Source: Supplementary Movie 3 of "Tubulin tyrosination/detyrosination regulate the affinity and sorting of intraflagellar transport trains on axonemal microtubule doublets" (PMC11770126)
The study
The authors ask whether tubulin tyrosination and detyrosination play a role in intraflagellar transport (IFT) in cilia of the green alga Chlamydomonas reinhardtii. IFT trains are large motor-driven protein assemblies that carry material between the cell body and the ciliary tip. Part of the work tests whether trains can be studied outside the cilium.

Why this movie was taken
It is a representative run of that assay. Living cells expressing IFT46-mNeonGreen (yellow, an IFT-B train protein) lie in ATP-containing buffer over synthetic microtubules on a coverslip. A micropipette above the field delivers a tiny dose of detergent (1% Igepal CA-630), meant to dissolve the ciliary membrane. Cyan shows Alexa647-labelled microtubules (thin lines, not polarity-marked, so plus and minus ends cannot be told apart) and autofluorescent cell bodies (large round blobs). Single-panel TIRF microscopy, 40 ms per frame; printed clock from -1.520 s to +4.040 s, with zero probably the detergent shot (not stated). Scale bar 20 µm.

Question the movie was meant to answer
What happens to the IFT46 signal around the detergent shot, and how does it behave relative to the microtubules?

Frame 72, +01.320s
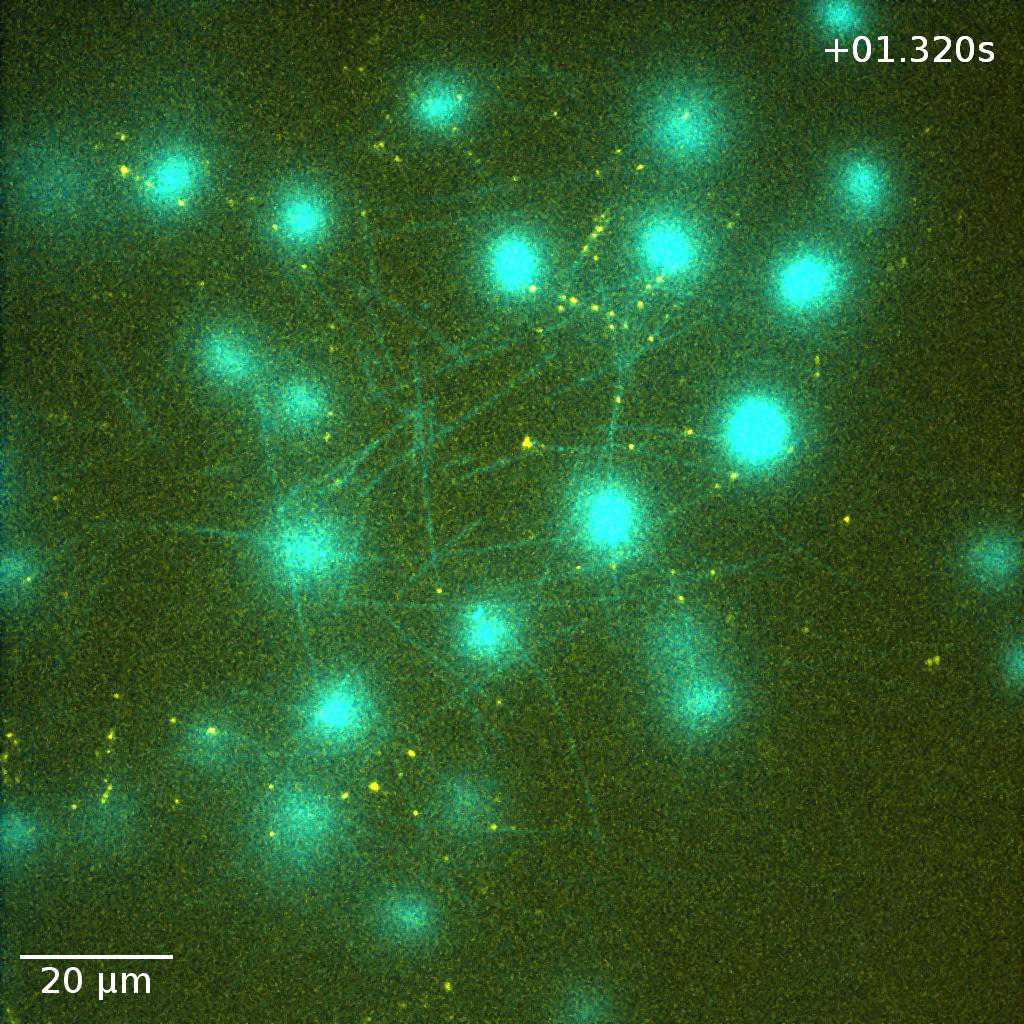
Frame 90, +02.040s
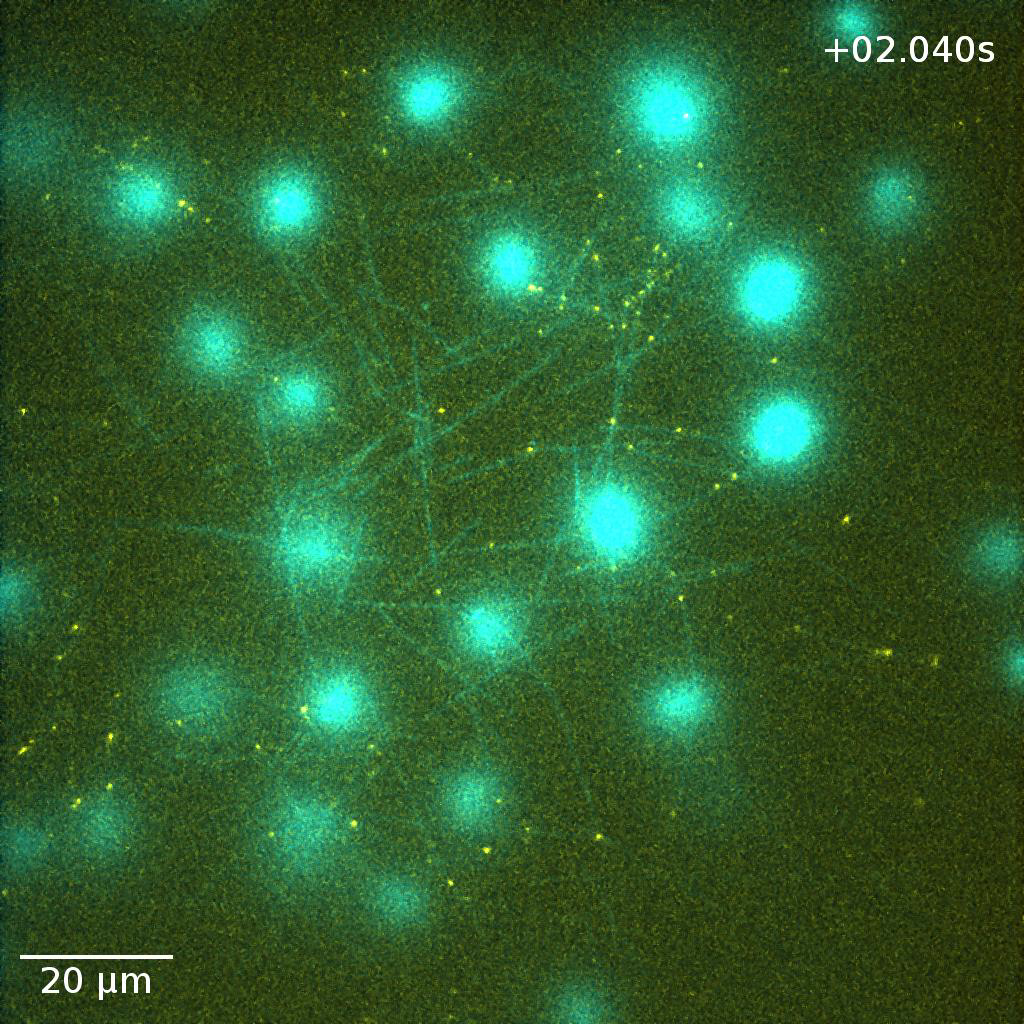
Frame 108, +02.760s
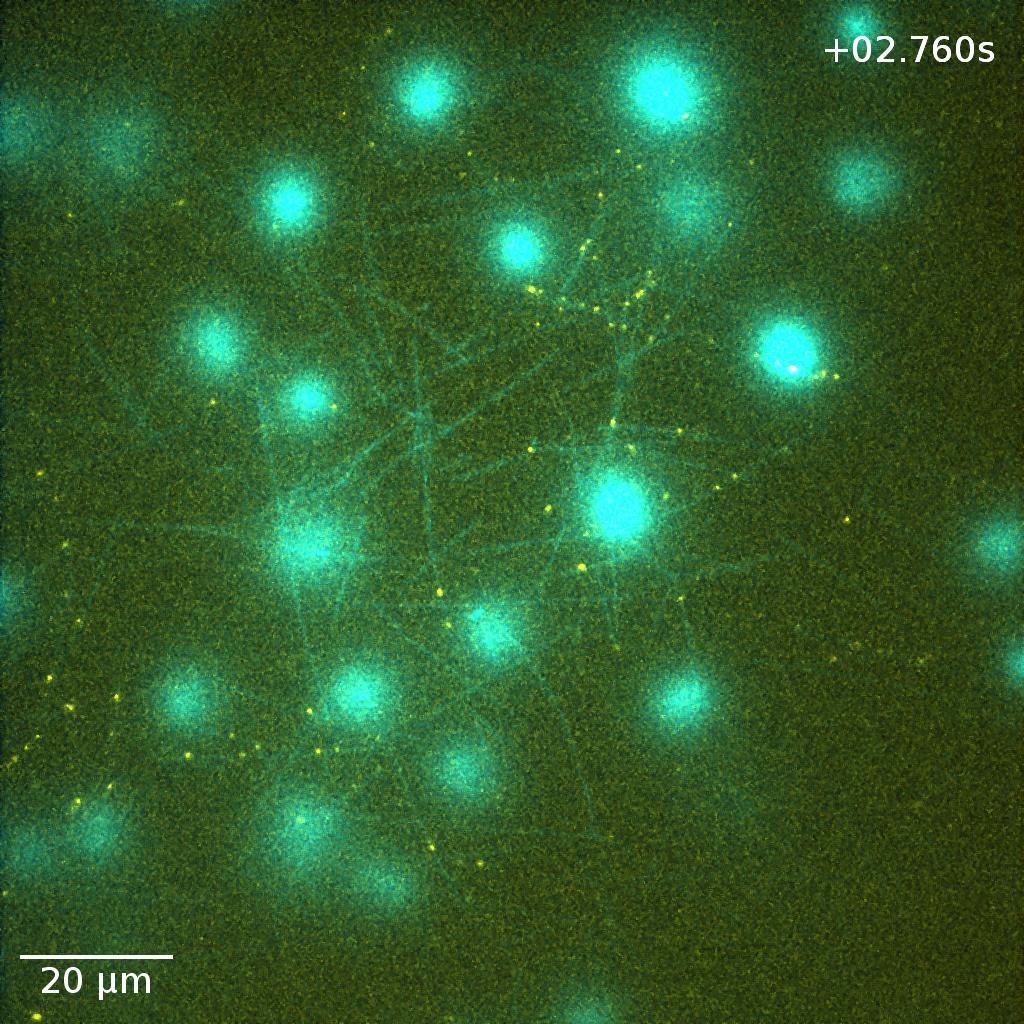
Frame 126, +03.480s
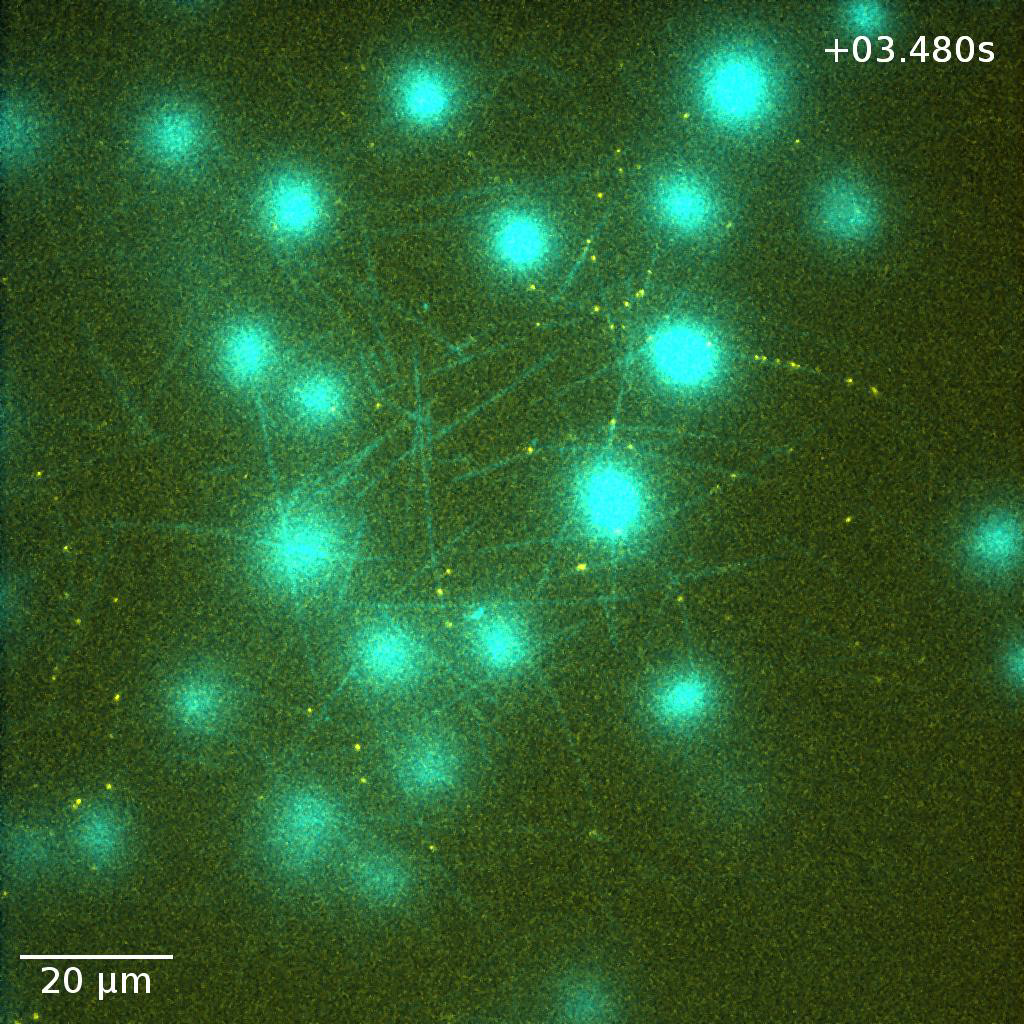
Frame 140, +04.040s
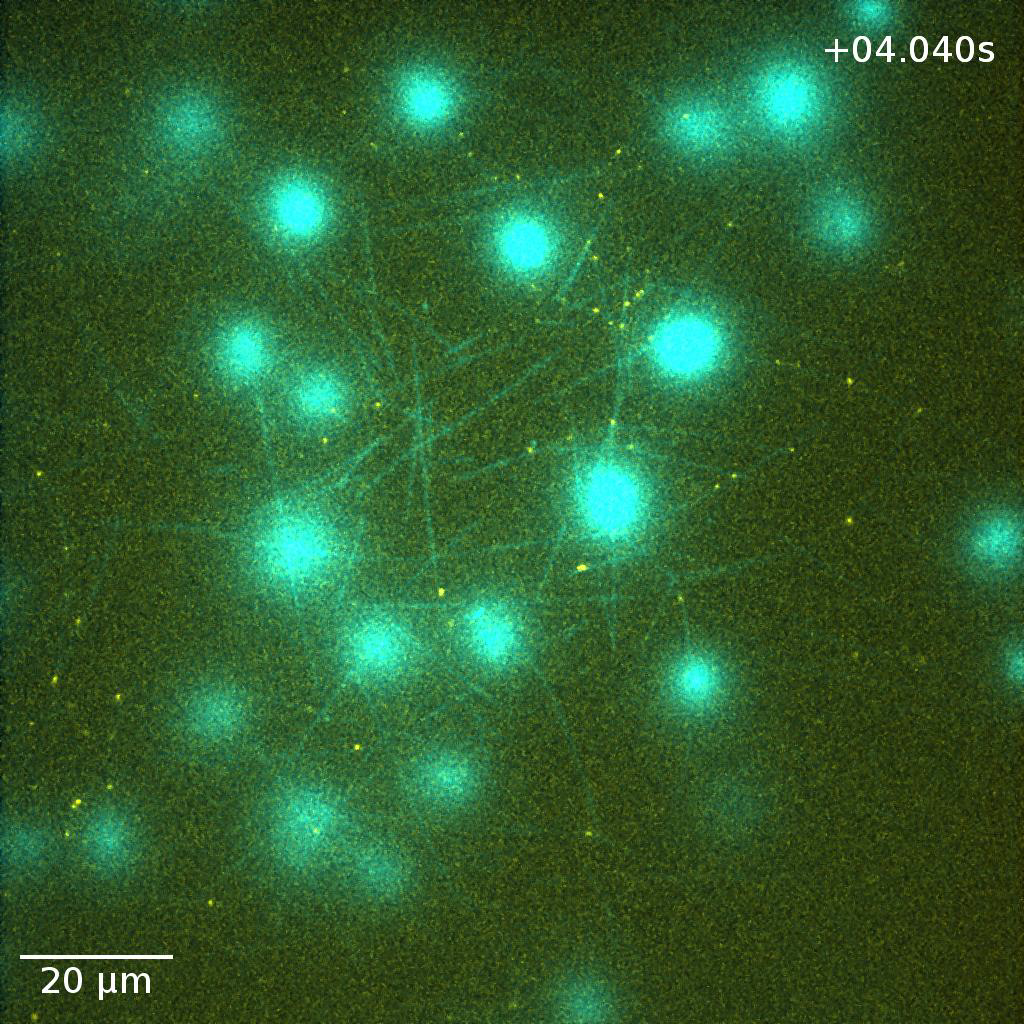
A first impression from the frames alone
Trains arrest abruptly at crossings and stay bound for the rest of the movie. Seen: one punctum stays at a filament crossing from about +0.72 to +4.04 s. Another travels about 9 µm and stops where a near-horizontal filament crosses. Inference: a train with many motors may bind two microtubules at once and lock itself in a tug-of-war, or may meet a physical obstacle. Holding without detaching suggests high total motor affinity. In the cilium, separate A- and B-tubule tracks normally prevent such conflicts.

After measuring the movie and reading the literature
Freed trains halt, not specially at crossings
Transport trains freed from algal cilia run along artificial microtubules and stop suddenly, as the paper already reports; in this movie 6 of 23 stops were at filament crossings, against about 5 expected by chance.

The tests that the claim needs came out against it, or cannot be run. Halts are not more frequent at crossings: 6 of 23 on-filament halts lay within 0.65 um of a crossing, and random positions on nearby filament predict 5.0 (p = 0.38). In six tracked runs, trains stopped at a crossing once and passed one six times; 18% of their path lay that close to a crossing anyway. Halts near crossings did not last longer: 3 of 6 were still detected late in the movie, against 14 of 17 elsewhere. In Movie 4, none of eight persistent spots lay within 0.65 um of the crossing. Changing microtubule density or labelling the motors is not possible here.

What is seen is abrupt, lasting arrest. When detergent opens the cilia, IFT46 trains spill onto the microtubules, run and stop. The clearest train covered 11.8 um in frames 63-75 without slowing, then stayed for all 65 remaining frames, about 0.8-1.1 um short of the filament said to stop it. A punctum at a fork stayed for 84 of 84 frames. Across the field, 50 of 82 static puncta were still detected near the end, so staying is common, not universal.

Some measurements point the other way. A loose filament map gave an excess near crossings (p = 0.03 at 0.66 um, 0.001 at 1.5 um), but it marked hundreds of false crossings along bundles. The hand-traced test has power 0.92 if 40% of halts are truly at crossings and only 0.48 at 20%. Halts were also close to traced filament ends more often than chance (6 of 23 against 1.6), but I traced those ends knowing where the puncta were.

The best explanation is halting independent of crossings, by motor inactivation or sticking. That cause is inference. Tug-of-war, steric block and running to an end may explain a minority.

The arrest is already published in the source paper: trains travel 2.7 +/- 2.1 um and do not resume, and 68% stay stuck. None of the figures I opened plots halts against crossings. The nearest outside result is temporary pausing of vesicles at intersections in cells (PMC5482975).

A caution for reuse: the printed clock gives trains in an intact cilium 10-13 um/s before the shot, several times the paper's roughly 1.5-3 um/s. Dropped frames or a mislabelled interval would explain it, which is inference.

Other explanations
1) Two-filament tug-of-war lock. For: some halts sit on junctions ((626,303) 0.25 um; (630,446) 0.19 um, a fork). Against: no excess, 6 passages to 1 stop, retention 3/6 vs 14/17. About 0.05.
2) Steric block by the crossing filament. For: the main train stops about 1 um short; vesicles in cells can pause at tight intersections (PMC5482975). Against: same counts. About 0.05.
3) Running to a microtubule end. For: 6/23 halts within 0.4 um of a traced end vs 1.6 expected; the paper gives 10%. Against: ends were traced by eye knowing the puncta, and the excess fades by 1.0 um. About 0.10 as the cause of a minority.
4) Sticking to glass, off filaments. For: 5/28 halted puncta in the box are over 0.6 um from a traced filament, though two of these, (777,361) and (756,357), lie on a filament I did not trace. The tested punctum (730,616) is dim and mobile, 49/74 frames. Against: 52/80 halts on filaments vs 19% of random points. About 0.02.
5) Blockage by ciliary debris: the authors saw no landing of FMG1-B, RSP3 or ODA components; not tested here.

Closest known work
PMC11770126 (source, opened): same arrest and retention; it does not analyse position relative to crossings. PMC5482975 (passages opened): vesicles in cells pause at microtubule intersections when their size is comparable to the spacing, temporarily; differs in cargo, setting and duration. PMC10662051 (passages opened): dynein and kinesin-3 vesicles pause in a tug-of-war in vitro, without crossings in the passages read. A recalled 'Osunbayo 2015' paper on tug-of-war at crossings was not returned by search and is untested. What is left as new here: only a null result on crossings from one movie.

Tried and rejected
Lenient orientation-peak map: p=0.03 and 0.001, over-detects (421 'crossings'). Strict automatic map: missed some junctions, so the cited region was traced by hand, with knowledge of the puncta. The first run-tracking script crashed, fixed; its pass counts use the strict map. A check counted the main train as passing no crossing at a 3.5 px tolerance; at 0.65 um it passed one. One of 7 runs in the box was dropped for lying on an untraced filament. The end-proximity result is biased by tracing. Movies 8 and 9 gave no crossing test. Cannot be run here: varying microtubule density, labelling kinesin-2 and dynein-2.

